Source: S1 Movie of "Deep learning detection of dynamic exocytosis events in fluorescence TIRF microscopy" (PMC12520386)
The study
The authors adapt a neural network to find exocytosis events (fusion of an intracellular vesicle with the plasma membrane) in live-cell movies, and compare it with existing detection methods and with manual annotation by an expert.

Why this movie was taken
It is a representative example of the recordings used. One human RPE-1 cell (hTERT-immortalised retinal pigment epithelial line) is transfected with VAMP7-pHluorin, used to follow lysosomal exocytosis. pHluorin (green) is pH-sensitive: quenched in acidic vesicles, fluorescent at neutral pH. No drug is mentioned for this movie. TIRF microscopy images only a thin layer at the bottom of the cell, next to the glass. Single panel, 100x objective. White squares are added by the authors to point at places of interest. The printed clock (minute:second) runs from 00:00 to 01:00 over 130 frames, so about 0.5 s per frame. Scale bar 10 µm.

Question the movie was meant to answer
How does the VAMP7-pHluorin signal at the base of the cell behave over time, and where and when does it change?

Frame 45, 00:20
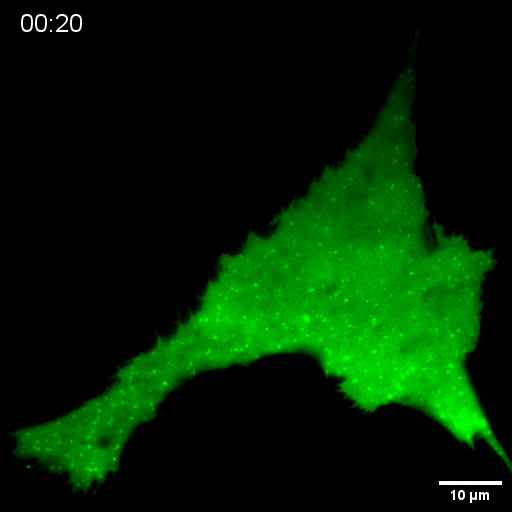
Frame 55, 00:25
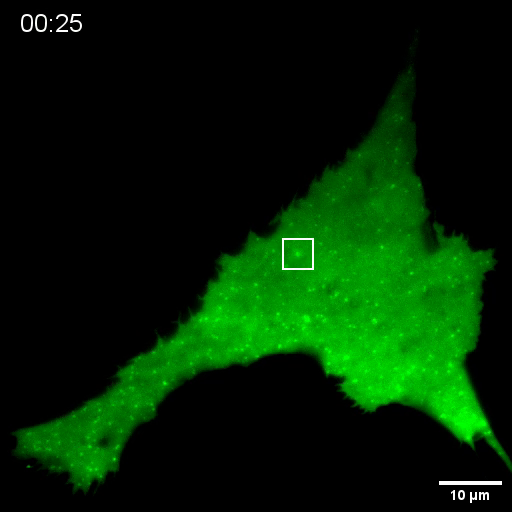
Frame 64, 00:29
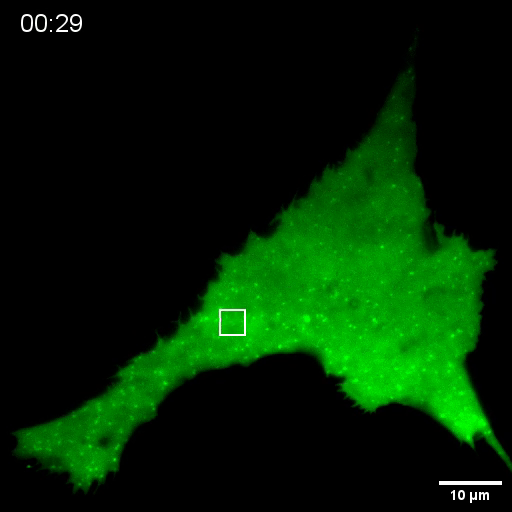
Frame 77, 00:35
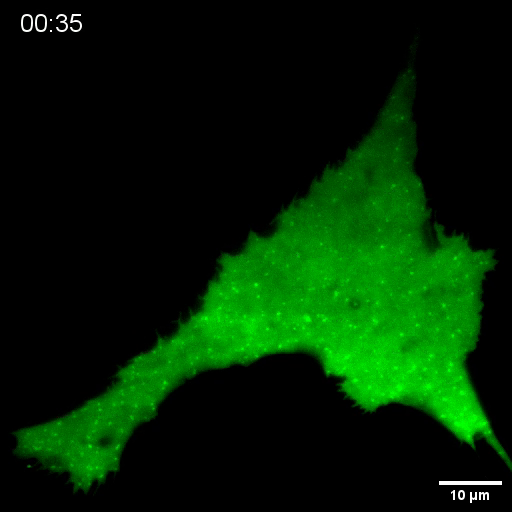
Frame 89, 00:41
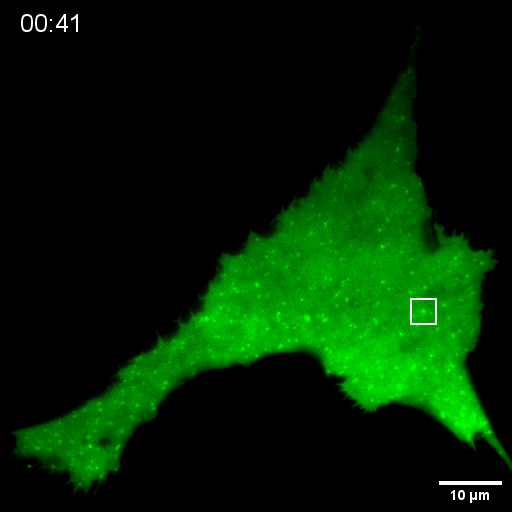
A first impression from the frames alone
A dim ring with a brighter middle, under 2 µm across, forms and disappears within about 15 s. Seen: from about 00:27 the diffuse VAMP7 signal drops in a compact ring around a brighter middle. The ring is deepest at about 00:33-00:35, weak by 00:39 and almost gone by 00:41, and no flash marks its start or end. Known: TIRF signal falls as membrane leaves the glass, so a ring can report height as well as protein density. Inference: the membrane may lift around a small contact or protrusion (podosome-like or an actin-driven basal invagination), or an assembly may exclude VAMP7. The background and the exocytosis reading do not explain it.

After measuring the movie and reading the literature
A brief dark ring under one cell
Once, in one human cell, a small patch of the underside dimmed as a ring about 1.2 µm across around an undimmed centre and recovered within about 18 seconds; the ring is really in the recording, but with a single label nobody can say whether the membrane lifted off the glass or the protein was pushed aside.

First the limit: the tests that would decide the cause (a membrane dye, an actin or adhesion marker, interference reflection) cannot be run on a one-colour movie. What follows is one event in one cell.

VAMP7-pHluorin coats the plasma membrane, so in TIRF it roughly reports the cell's underside. In this RPE-1 cell a small patch dims as a ring and recovers. The trough lies about 0.6 µm from the centre. The ring-to-surround ratio goes from 0.883 ± 0.010 to 0.70 at frame 73 and back to 0.87, below half depth for about 11 s and lasting about 18 s overall. The centre does not brighten; it is spared. The patch was already slightly dim, and no flash is seen.

Supplementary movie 2 is the same recording, separately encoded. The ring is there at the same frames, so compression or drawing is very unlikely to have made it. S2 also shows that S1's contrast exaggerates it: the loss is about 11-13 %. Ring and centre move together, partly with the surrounding tissue.

It did not repeat: no further clear ring in S2, none in four independent movies. This rests partly on visual judgement, since puncta and gaps in other movies score as high. Dip depth alone is ordinary too: other transient dark patches are as deep. One about 4.6 µm away was darkest near frame 49 and recovered as the ring deepened (one pair, not evidence of a link).

What made it? No zone around the ring brightens measurably, and nothing spreads outward, so exocytosis fits poorly. My leading inference, about 45 %, is a shallow lift, of the order of 10-30 nm, around a remaining contact. A plain lift would give a disc, so the spared centre is an added assumption. Exclusion of VAMP7 by a brief assembly (25 %) remains open, because fast diffusion could erase a rim; so does an optical effect of a nearby organelle (18 %). A podosome with invaginated membrane is disfavoured: there the membrane signal rises in the ring.

The paper neither describes nor plots this in the text searched, Figs 1-4 or S1-S4 Figs. Ventral height changes are already measured by interference reflection and TIRF. What is left as new is one unusual shape, seen once.

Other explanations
A. VAMP7 exclusion by a short-lived adhesion, cortical or contact-site assembly, about 25 %. For: fits a ring around a free centre; dark streaks resembling focal adhesions exist in this cell (a check gallery; identity inferred). Against, weakly: no rim gain.

B. An unlabelled organelle or refractile body near the membrane altering excitation or collection, about 18 %. For: concentric symmetry; ring and centre move together, somewhat more than the local tissue. Against: trough radius constant and no second fringe or bright rim. Conventional TIRF does suffer scattering and shadowing by cell structures (abstract only).

C. Endocytic, macropinocytic or exocytic intermediate, or an unrelated punctum inside a dark disc, about 10 %. Against exocytosis: no visible flash and no outward-spreading bright signal. The unrelated punctum is not excluded.

D. Camera, compression, overlay or display artefact, about 2 %. Against: present in two separate encodes; limited in time; no repeated frames or global step; no square drawn on it; moves relative to the image.

Podosome with membrane invagination, as one version of the reader's idea, is disfavoured: in PMC7070051 membrane signal rises around the core, the opposite sign, though on a fluid substrate and in other cells.

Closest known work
Nearest opened: PMC7070051, podosome-like adhesions on fluid RGD membranes: 0.5-2 µm, core plus ring, core in close contact by interference reflection. Same: size and geometry. Differs: membrane signal rises in the ring; fluid substrate; fibroblasts.

PMC10787898 (opened): basal membrane height fluctuations by interference reflection in HeLa during de-adhesion. Same: ventral height changes. Differs: statistical fluctuations; no ring in the passages read.

PMC4361759 (opened): TIRF intensity used to infer transverse motion of tens of nm over seconds in T cells. Same principle. Differs: bright microvillus contacts.

PMC4550233 and PMC9944300: abstracts only; TIRF shadowing, and inverse blebs of the basal membrane.

What is left as new: one dark ring with a spared centre, about 18 s, in an untreated RPE-1 cell labelled with VAMP7-pHluorin. Nine searches matched titles and abstracts only, so absence from print is weakly supported.

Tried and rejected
Measurements that went against a special status: (1) dip depth is not distinctive. With overlay squares masked, the ring's 0.153 in S1 is barely above an edge-region site at 0.146; in S2 it leads by 0.092 to 0.083, the latter at a cell edge; S3-S6 contain larger transient dips, up to 0.325 in S3. (2) The ring-template margin is small: 0.112 against 0.093 in S1 and 0.102 against 0.088 in S2, the runners-up being puncta on shallow patches. Distinctive status rests on shape plus time course, judged by eye. (3) S2 frame 379 (y 312, x 328) is a punctum on a dark irregular patch, which I did not count as a clear ring; another reader might.

Discarded: first S2 scan, contaminated by detection boxes; S1 census, contaminated by white squares; amplitudes of the disc-plus-spot fit, degenerate; first S2 trace, about 1 px off centre and showing a false dip in the centre (corrected).

The template is insensitive in punctate cells (bafilomycin, HeLa).

